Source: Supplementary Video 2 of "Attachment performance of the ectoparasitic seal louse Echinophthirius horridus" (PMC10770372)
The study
The authors examine the legs and claws of the seal louse, a wingless blood-feeding insect that lives in the fur of true seals, using electron microscopy, confocal microscopy and stained sections. They also measure the force needed to pull lice off cut seal fur underwater. The lice were collected from harbour and grey seals found dead or moribund on the German North Sea and Baltic coasts.

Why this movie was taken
It accompanies the description of how the louse holds itself on fur, and shows one louse with seal hairs. It is a magnified colour view with no fluorescent marker or stain mentioned; the louse is the brownish body and the pale strands are seal hairs, against a dark blue-violet background. There is a single panel. The louse has three pairs of legs, each ending in a claw. The age and sex of this louse, the medium around it, the magnification, and the real frame interval are not stated. No clock or scale bar is visible in the first and last frames.

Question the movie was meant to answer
How does the louse move in relation to the hairs, and what do its legs and claws do with them?

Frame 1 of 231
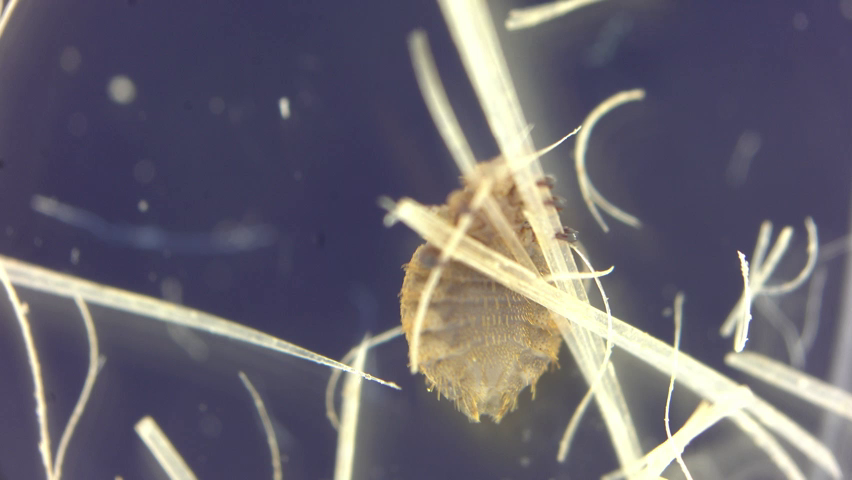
The seal louse is a wingless blood-feeder that has to stay in the coat of a diving host, so its legs work mainly as hair clamps. In this species tibia and tarsus are fused, and each strongly sclerotised claw closes a hair against a thumb-like counterpart on that segment. A short tendon pulls the claw, and holding on needs steady muscle tension, because the grip is not kept once tension is lost (PMC12749021). Moving through fur therefore means releasing and regripping some legs while others hold. The movie tests how this louse coordinates that on loose hairs, which vary here from stout, flattened shafts, probably guard hairs, to thin curled ones, probably underfur.

At the start the louse appears to be already attached. Its dark, presumably heavily sclerotised claws emerge at several points along the far edge of one thick shaft beside the thorax, as expected if several legs hook around the same hair. That shaft lies across the leg-bearing region, so we are probably seeing the underside. The broad abdomen tapers behind, bearing rows of short setae and a bristly tip, with no sign of gripping hair. Other hairs merely cross the body, partly hiding the head and legs. One frame cannot show whether the claws are actively clenched or whether the louse is moving.

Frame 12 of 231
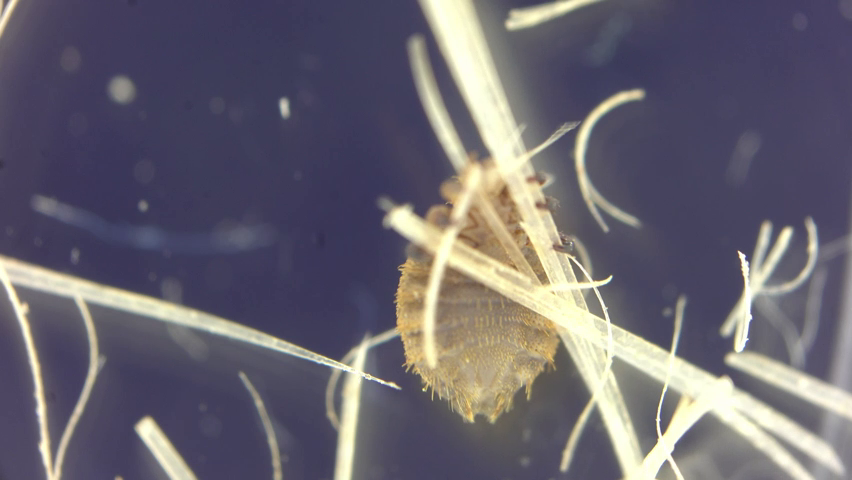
The louse makes two small regrips on the stout shaft while its rear leg on that side anchors it. The middle claw moves headward until it almost touches the front claw; then the front leg lifts its claw off the shaft and comes down farther headward. The rear claw stays at the far edge and slips slightly tailward with a barb on the shaft, both by about 4% of the body length. That shared movement suggests the claw is clamped and drags the loose hair with it. Clenching within each claw is still not resolved.

The rest of the activity comes in bursts. A small appendage, perhaps an antenna or foreleg, appears beside the head. The rounded legs on the unanchored side then spread outward, and the thin curved hair across the body swings abruptly, its fine tip smearing with the speed. Those legs are probably pushing or catching it, but contact is hidden. The shaft tilts slightly and the abdomen hardly advances, so the legs are rearranging their holds before they carry the body.

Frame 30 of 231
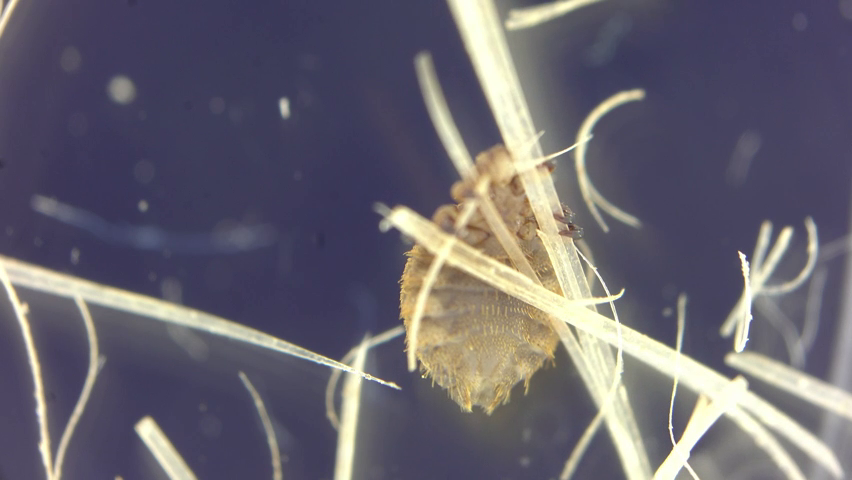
The louse now steps its rear leg and then its front leg along the stout shaft. Three claws, probably one per leg on that side, begin roughly evenly spaced along the far edge. Midway through, the rear claw smears in one quick headward swing and ends almost against the middle claw, which slips slightly tailward. The front claw then moves ahead, widening the gap in front. The body follows more slowly, with head and abdomen tip both advancing a little.

Probably the paired rear claws hold while the front leg reaches, so the shaft is never left without a grip. The rear claw blurs right at the shaft's edge, so whether it opens fully or slides along slackened is not clear. The barb on the shaft moves tailward by about 5% of the body length, so part of the pull draws loose hair past the body. The shaft also swings sideways and the thin hair over the abdomen drifts outward. The opposite legs have no clear hold, leaving one side to do most of the visible work.

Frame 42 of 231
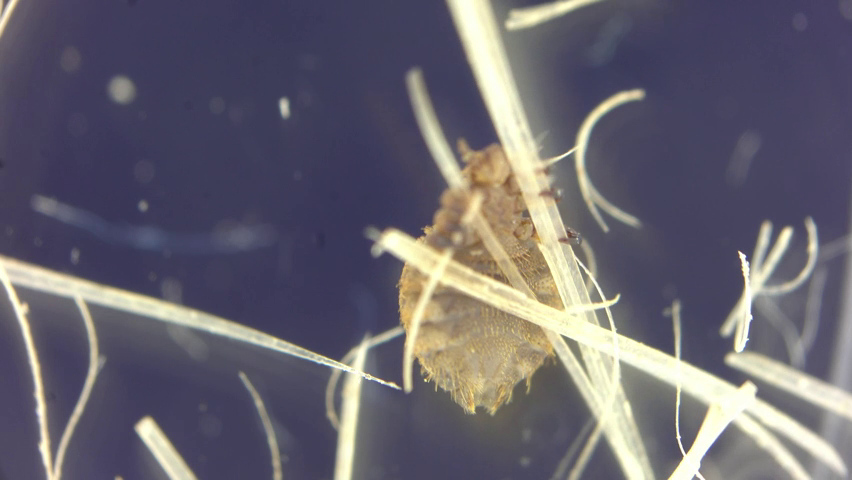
The louse takes a clear step with its middle leg while the legs in front and behind hold the stout shaft. The middle claw leaves its place beside the rear claw, smears with speed as it travels headward, then settles just behind the front claw, where it stays. The rear claw keeps its grip throughout. This strengthens the idea that one leg steps at a time: the middle leg probably loosens its clamp, swings and regrips while two others secure the body. Whether the claw opens fully or slides slackened along the hair is still unresolved.

The rear claw and the barb on the shaft slide tailward together by about 5% of the body length while the abdomen tip barely advances. The held hair is therefore drawn back past the louse, as expected if the claw is clamped on a hair that is free to slide. Meanwhile an appendage, probably an antenna, extends beside the head and changes angle, perhaps probing nearby hairs. The opposite legs draw closer to the thorax late in the interval, and the hairs crossing the body shift, suggesting a slight twist as well as stepping.

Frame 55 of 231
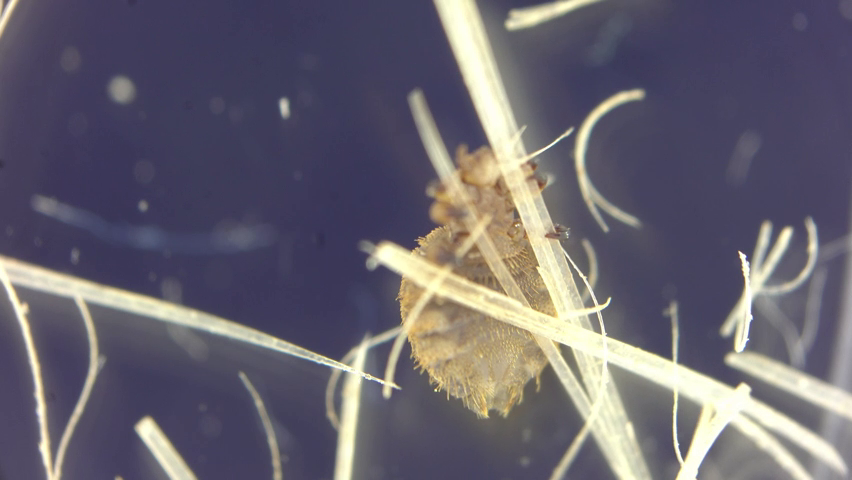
The louse continues the stepping sequence along the stout shaft, moving its rear leg and then its middle leg. The rear claw swings headward, its blur standing out from the shaft's edge, and settles almost against the middle claw. The middle claw then leaves this pair and moves up behind the front claw. Each time the other claws stay at the hair, so attachment is probably never lost.

Between these steps the rear claw moves back tailward, more slowly than it swung forward, ending near its starting place, yet the head and abdomen tip gain almost no ground. The barb on the shaft travels tailward by nearly the same distance, close to a tenth of the body length. A slipping claw would leave the hair behind, so this is good evidence for a pulling stroke that drags the clamped, loose hair past the body. Relative to that hair the louse is climbing, although it stays almost in place.

On the other side, a leg near the head reaches outward, and the legs end spread beside the thorax as a hair crossing the body swings. They may be bracing or searching for a hold; no grip is visible.

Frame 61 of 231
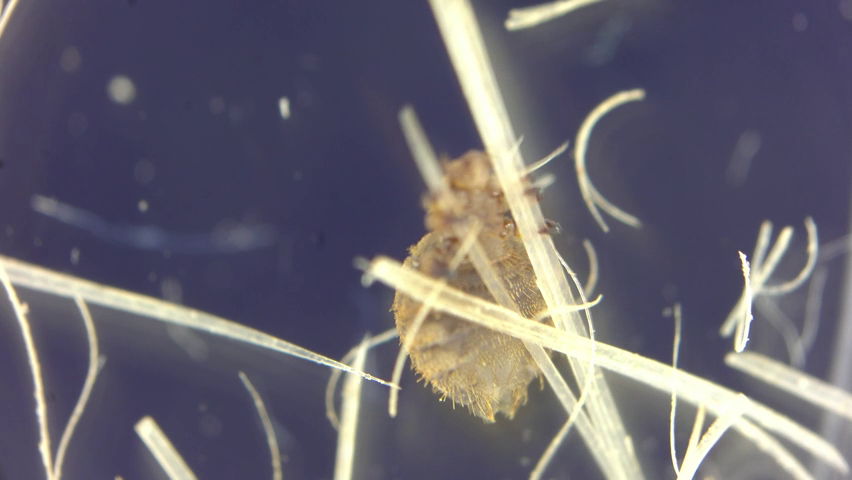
The louse first pauses with its grip in place, then gives one abrupt heave that moves insect and hairs together. Through most of the interval the rear claw stays at the stout shaft beside the front of the abdomen, and the two forward claws stay close together near the head. Holding still like this shows the clamp can be maintained between steps; in this species that is thought to need continued muscle tension (PMC12749021), which the movie cannot show.

In the last frame the whole body shifts slightly away from the shaft's far edge and tailward, so no ground is gained. The shaft moves sideways with it, and its barb jumps tailward by about 3-4% of the body length. The two forward claws shift tailward by about the same amount, as expected if they stay clamped, while the rear claw shifts headward and is probably loosening for its next step. The hairs lying across the thorax and abdomen also slide tailward. The legs on the opposite side blur in the same moment; they may be pushing on the overlying hair, but contact is hidden.

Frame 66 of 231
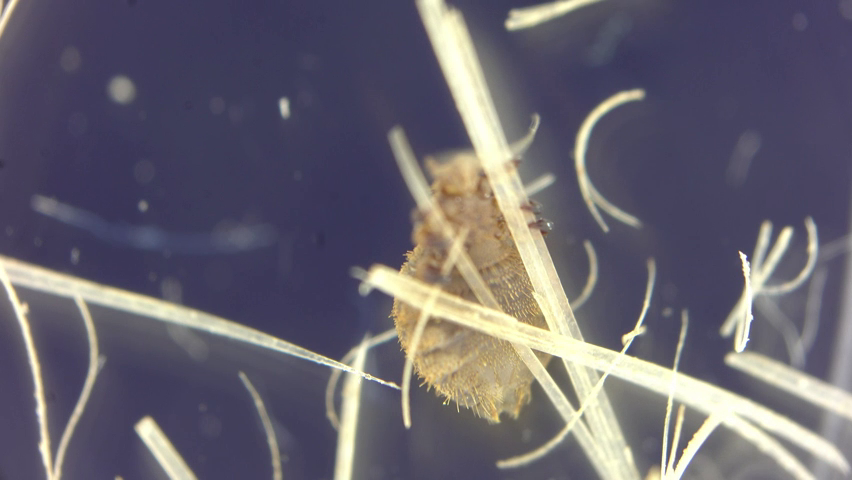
The louse finishes a rear-leg step, makes a front-leg step, then draws the hair back past its body. The rear claw closes up behind the middle claw while the middle claw itself slips tailward with the shaft. The front claw, which began beside the middle claw, then moves headward and opens a clear gap. At the end the middle and rear claws, now a close pair, shift tailward together and most likely carry the load during this reach.

The head gains no ground and swings slightly away from the shaft, but a blunt hair end on the shaft's far side comes into view ahead of it. This strengthens the earlier pulling-stroke reading: a loose hair slides tailward when the clamped legs pull, whereas a hair rooted in skin would probably let the louse advance.

A hair beside the opposite legs also slides tailward, so they may be pulling too, though contact is hidden. A thin hair beside the abdomen springs outward and another swings in front of the head, probably released or pushed by these movements.

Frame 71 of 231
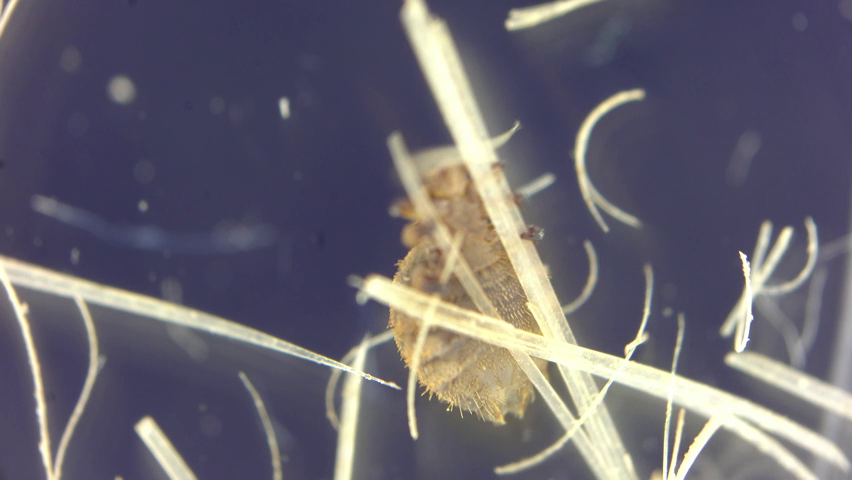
The louse holds through most of this interval, then starts another middle-leg step on the stout shaft. The middle and rear claws stay close together at first and drift slightly tailward. At the end the middle claw separates and moves headward, blurring, while the front and rear claws remain at the shaft on either side of it. Coming after the front-leg reach, this probably moves the middle leg up behind the new forward hold, again leaving two legs to secure the body. Its regrip is not yet visible.

Before that step, two legs on the opposite side spread outward from the thorax, the front one showing a darker tip, probably its claw. They may be searching for a hold or bracing, but no grip is resolved. The shaft tilts slightly, carrying its claws with it, and the head draws back a little while the abdomen tip stays put. The legs are therefore still rearranging their holds without gaining ground.

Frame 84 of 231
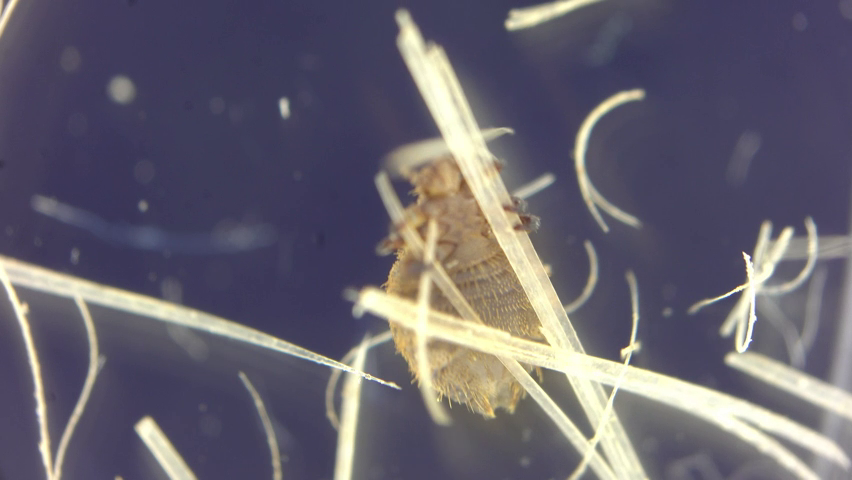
The louse completes the middle-leg step, holds, then steps its rear leg while both sides probably pull hairs tailward. The middle claw settles just behind the front claw almost at once, supplying the regrip missing from the last note. All three claws then stay nearly still along the stout shaft. Late in the interval the rear claw swings headward, blurring, as the middle claw moves back, and the two end close together. The front claw stays beside the shaft near the head, probably keeping its hold.

The shaft's blunt end slides tailward while head and abdomen tip gain little ground, strengthening the idea that pulling moves loose hair instead of the insect. On the opposite side, the legs sweep tailward in the same burst, exposing dark claw tips, and the hair lying across them slides the same way while a thinner one swings. These legs now seem to be hauling hair rather than just bracing, although no closed claw is resolved.

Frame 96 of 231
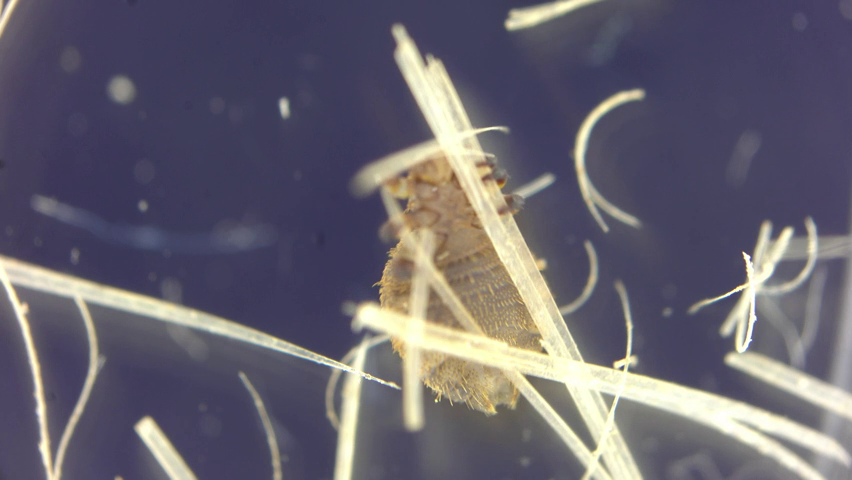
The louse takes two quick steps along the stout shaft, first with its middle leg and then its rear leg. The middle claw leaves the rear one, blurs headward and settles just behind the front claw. After a short hold, the rear claw makes the same swing and ends close behind them. Each swing occurs while other claws remain beside the shaft, fitting the hold-and-reach pattern.

Before its own step, the rear claw drifts slightly tailward with the shaft, whose blunt end slips back while head and abdomen tip gain almost no ground. Such matched movement favours a clamped claw drawing hair back over a slipping claw.

On the opposite side, two legs swing headward after their earlier tailward sweep, resembling recovery for another pull. A dark, blurred structure, probably that side's hind claw, stays beside the thin hair over the abdomen. This hair swings and looks straight at the end, perhaps rolled by that leg, but its grip is unresolved.

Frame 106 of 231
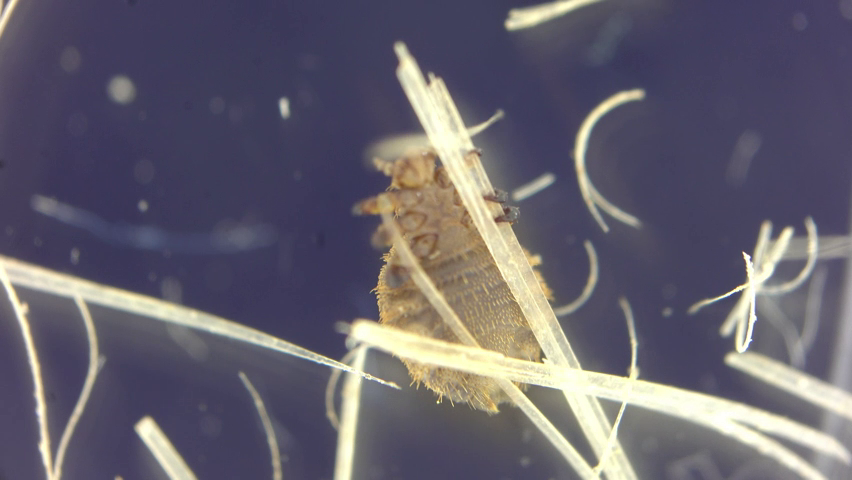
The louse reaches with its front leg again while the other two legs on that side draw the stout shaft back. The middle and rear claws begin just behind the front claw and then shift slowly tailward as a close pair, while the front claw opens a gap toward the head. The shaft's blunt end slips tailward by a similar amount, yet head and abdomen tip gain almost no ground. This matches the earlier front-leg reach and again favours clamped claws over slipping ones, so the cycle now looks repeatable even without advance.

On the opposite side, the foreleg extends outward beside the head, exposing its dark claw tip, while the hair lying over the head swings forward and blurs. The leg may have pushed or released it, and it now seems to be searching, with no grip visible. The thin hair over the abdomen disappears abruptly at the start, probably flicked away or tipped out of focus, so whether the hind claw was holding it remains unknown.

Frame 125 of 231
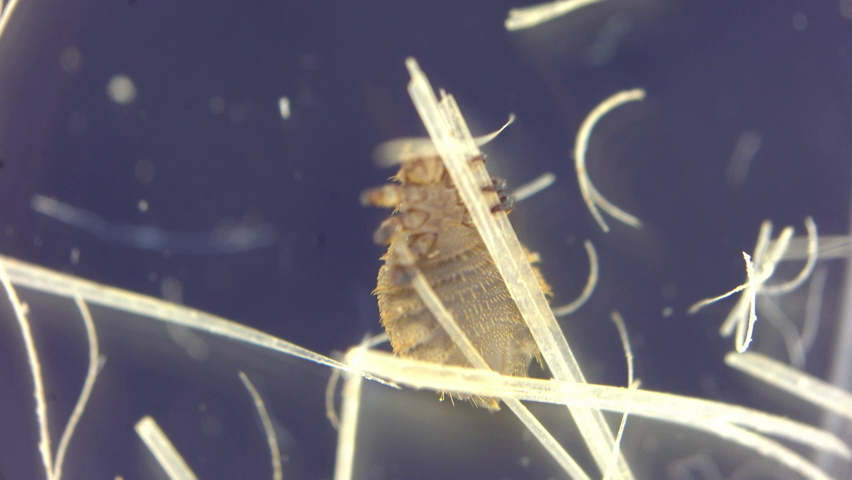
The louse completes another round of regripping on the stout shaft, then uses all three holds to draw it back. After the front-leg reach, the middle claw moves headward and settles behind the front claw. Only after a pause does the rear claw follow, blurring as it swings up behind the middle one. Since the first clear front-leg step, the order has been regular: twice so far the front leg has stepped once, followed by two rounds of middle then rear, and this interval begins a third such series. In filmed seal lice the front legs likewise seek a foothold before the other legs advance (PMC12749021). The front leg probably sets the next target and the two behind it take shorter, more frequent steps.

In the later half, the claws slide tailward about as far as the hair ends at the shaft's tip, which again favours clamped claws. Head and abdomen tip gain no lasting ground.

On the opposite side, the legs swing headward, then back tailward, the foreleg ending extended with no visible grip. The dark structure, probably the hind claw, follows the same stroke along the diagonal hair, which slips tailward; it may be gripping it. The large hair across the abdomen pivots tailward too, perhaps dragged by the hairs crossing it.

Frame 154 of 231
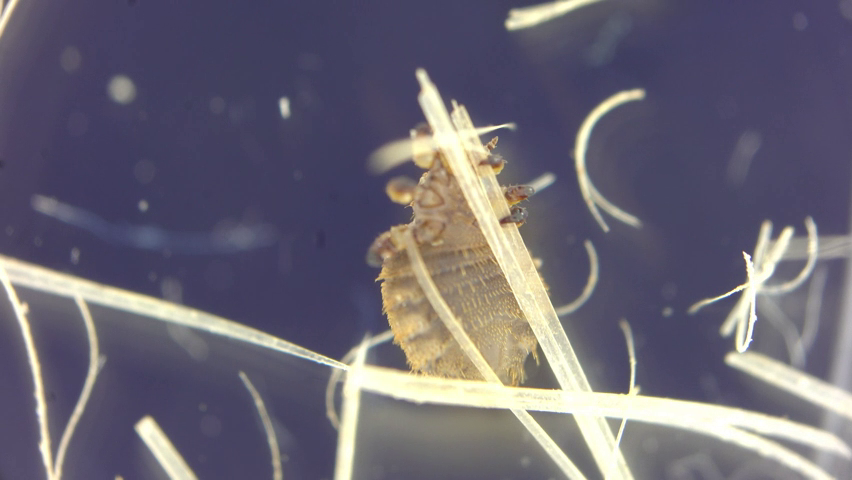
The louse renews two of its holds and eases its body forward over the rear one. At first all three claws stay on the stout shaft and slide tailward with it. Midway the front leg lets go, turns beside the edge and lays its claw across the hair again near its old place. Late on the middle leg lets go too: by the end its tip stands clear of the shaft, claw folded, with no hair visible between claw and leg. This repeats the front-then-middle order of earlier cycles.

From about midway the thorax creeps headward, by about 5% of the body length, while the rear claw and the hair's end together shift slightly tailward and sideways. The legs on that side have therefore probably flexed against a clamped hair, and the effort is shared between moving the body and moving the hair. The abdomen tip rises only slightly; it disappears behind the crossing hair mainly because that hair slides tailward. An antenna comes into view beside the front claw.

The opposite legs keep cycling without a clear hold: the front ones fold in, extend outward and swing headward. At the end the hind claw swings from over the abdomen to outside the diagonal hair's end. It may have been pushing off that hair or releasing it, leaving its suspected grip unproven.

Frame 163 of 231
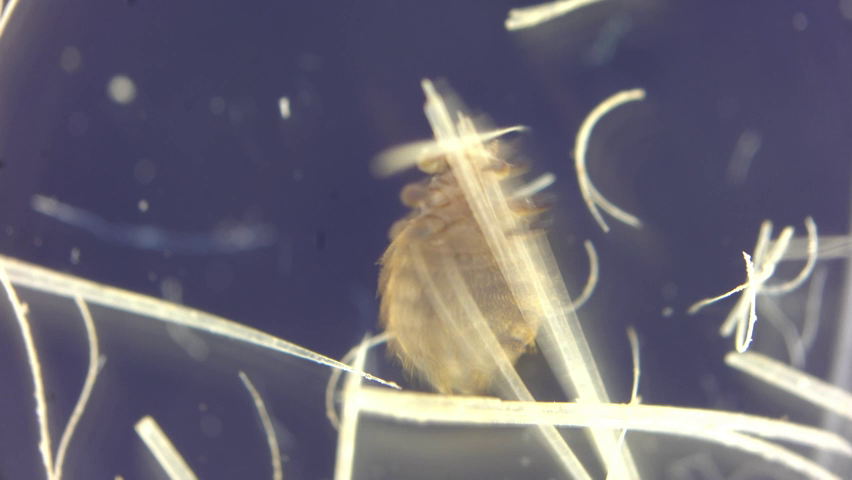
The louse regrips with its middle leg, pauses, then frees that leg again as it jerks body and hairs together. The middle leg swings headward and lays its claw across the shaft between the other two, where it stays for several frames. Just before the final burst it slides back off the edge, leaving the front and rear claws as the visible holds.

On the opposite side, the hind leg swings headward and inward in a few quick movements. Its rounded end then rests at the end of the diagonal hair for several frames, with a dark tip, probably the claw, bent inward over the thorax. The leg may have caught that hair, but no closed claw is resolved.

In the final burst, the abdomen twists away from the shaft and its tip rises clear of the crossing hair, by about 5% of the body length. At the same moment the shaft swings outward, both smearing with speed. The claws blur sideways with the shaft, so the front and rear ones are probably still clamped while the legs pull or push against it. The diagonal hair is jolted too, though contact with the abdomen could explain that. The head gains no clear ground, so the body is turning about its holds more than walking.

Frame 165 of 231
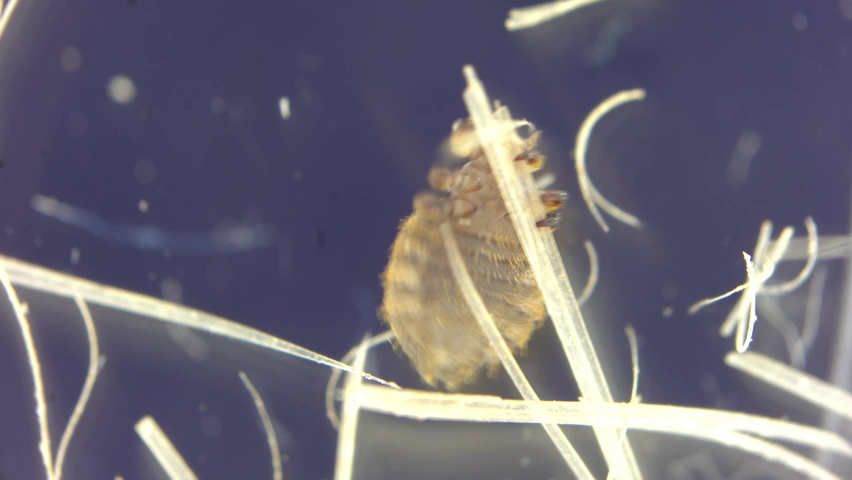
The louse finishes the twist as a pivot, swinging its head and thorax outward with the stout shaft while the abdomen tip barely moves. The thorax also gains about 7% of the body length headward. Only the front and rear claws reach across the shaft's far edge; the middle leg stands clear between them with its claw folded and no hair inside it. The shaft has swung outward with the two holding claws, and its ends have hardly moved along its length. Such matched movement suggests that two clamps held through the jerk and that the body turned and was drawn forward about them. In other work, seal lice can rotate on a single hair using only the three legs of one side (PMC12749021).

The rows of abdominal setae now run more obliquely, so the body has turned and may also have rolled slightly. On the opposite side, the legs are drawn in beside the thorax, and the diagonal hair's end now lies close to the hindmost one. That end moved about as far as the thorax, so the leg may have pulled the hair headward, or the turning body may have dragged it; a closed claw is still not resolved there.

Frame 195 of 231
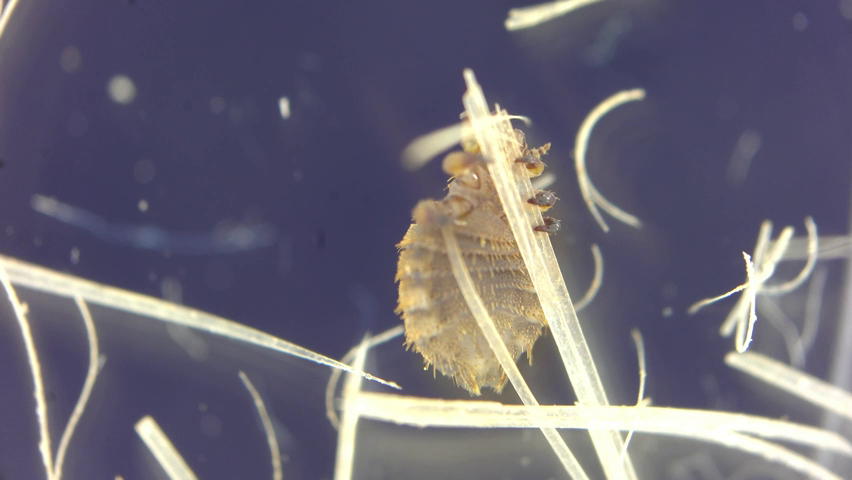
The louse regrips with its middle leg and then holds on while its front leg searches, and the hairs finally show what is being clamped. Early on the middle leg stands free of the shaft, claw folded. It then turns, swings headward and lays its claw across the hair a little ahead of the rear one, so here a full release and regrip is visible. Next the front leg leaves the hair, sweeps outward beside the antenna, returns and lays its claw across the hair again. The rear claw stays on throughout.

Twice the "stout shaft" separates into two hairs. Each time the inner one swings toward the body, carrying the longer blunt end, while the outer one stays with the claws, whose dark tips reach across it alone. The legs therefore clamp only the outer hair. That hair has its own shorter blunt end, and in earlier cycles both ends slid tailward equally, so the earlier pulling did move the held hair.

The opposite hind leg moves off the diagonal hair's end and later returns while the hair barely shifts, arguing against a continuous grip. A hair tips up beside the head, perhaps levered by a foreleg. The abdomen swings toward the shaft, but the louse makes no clear advance.

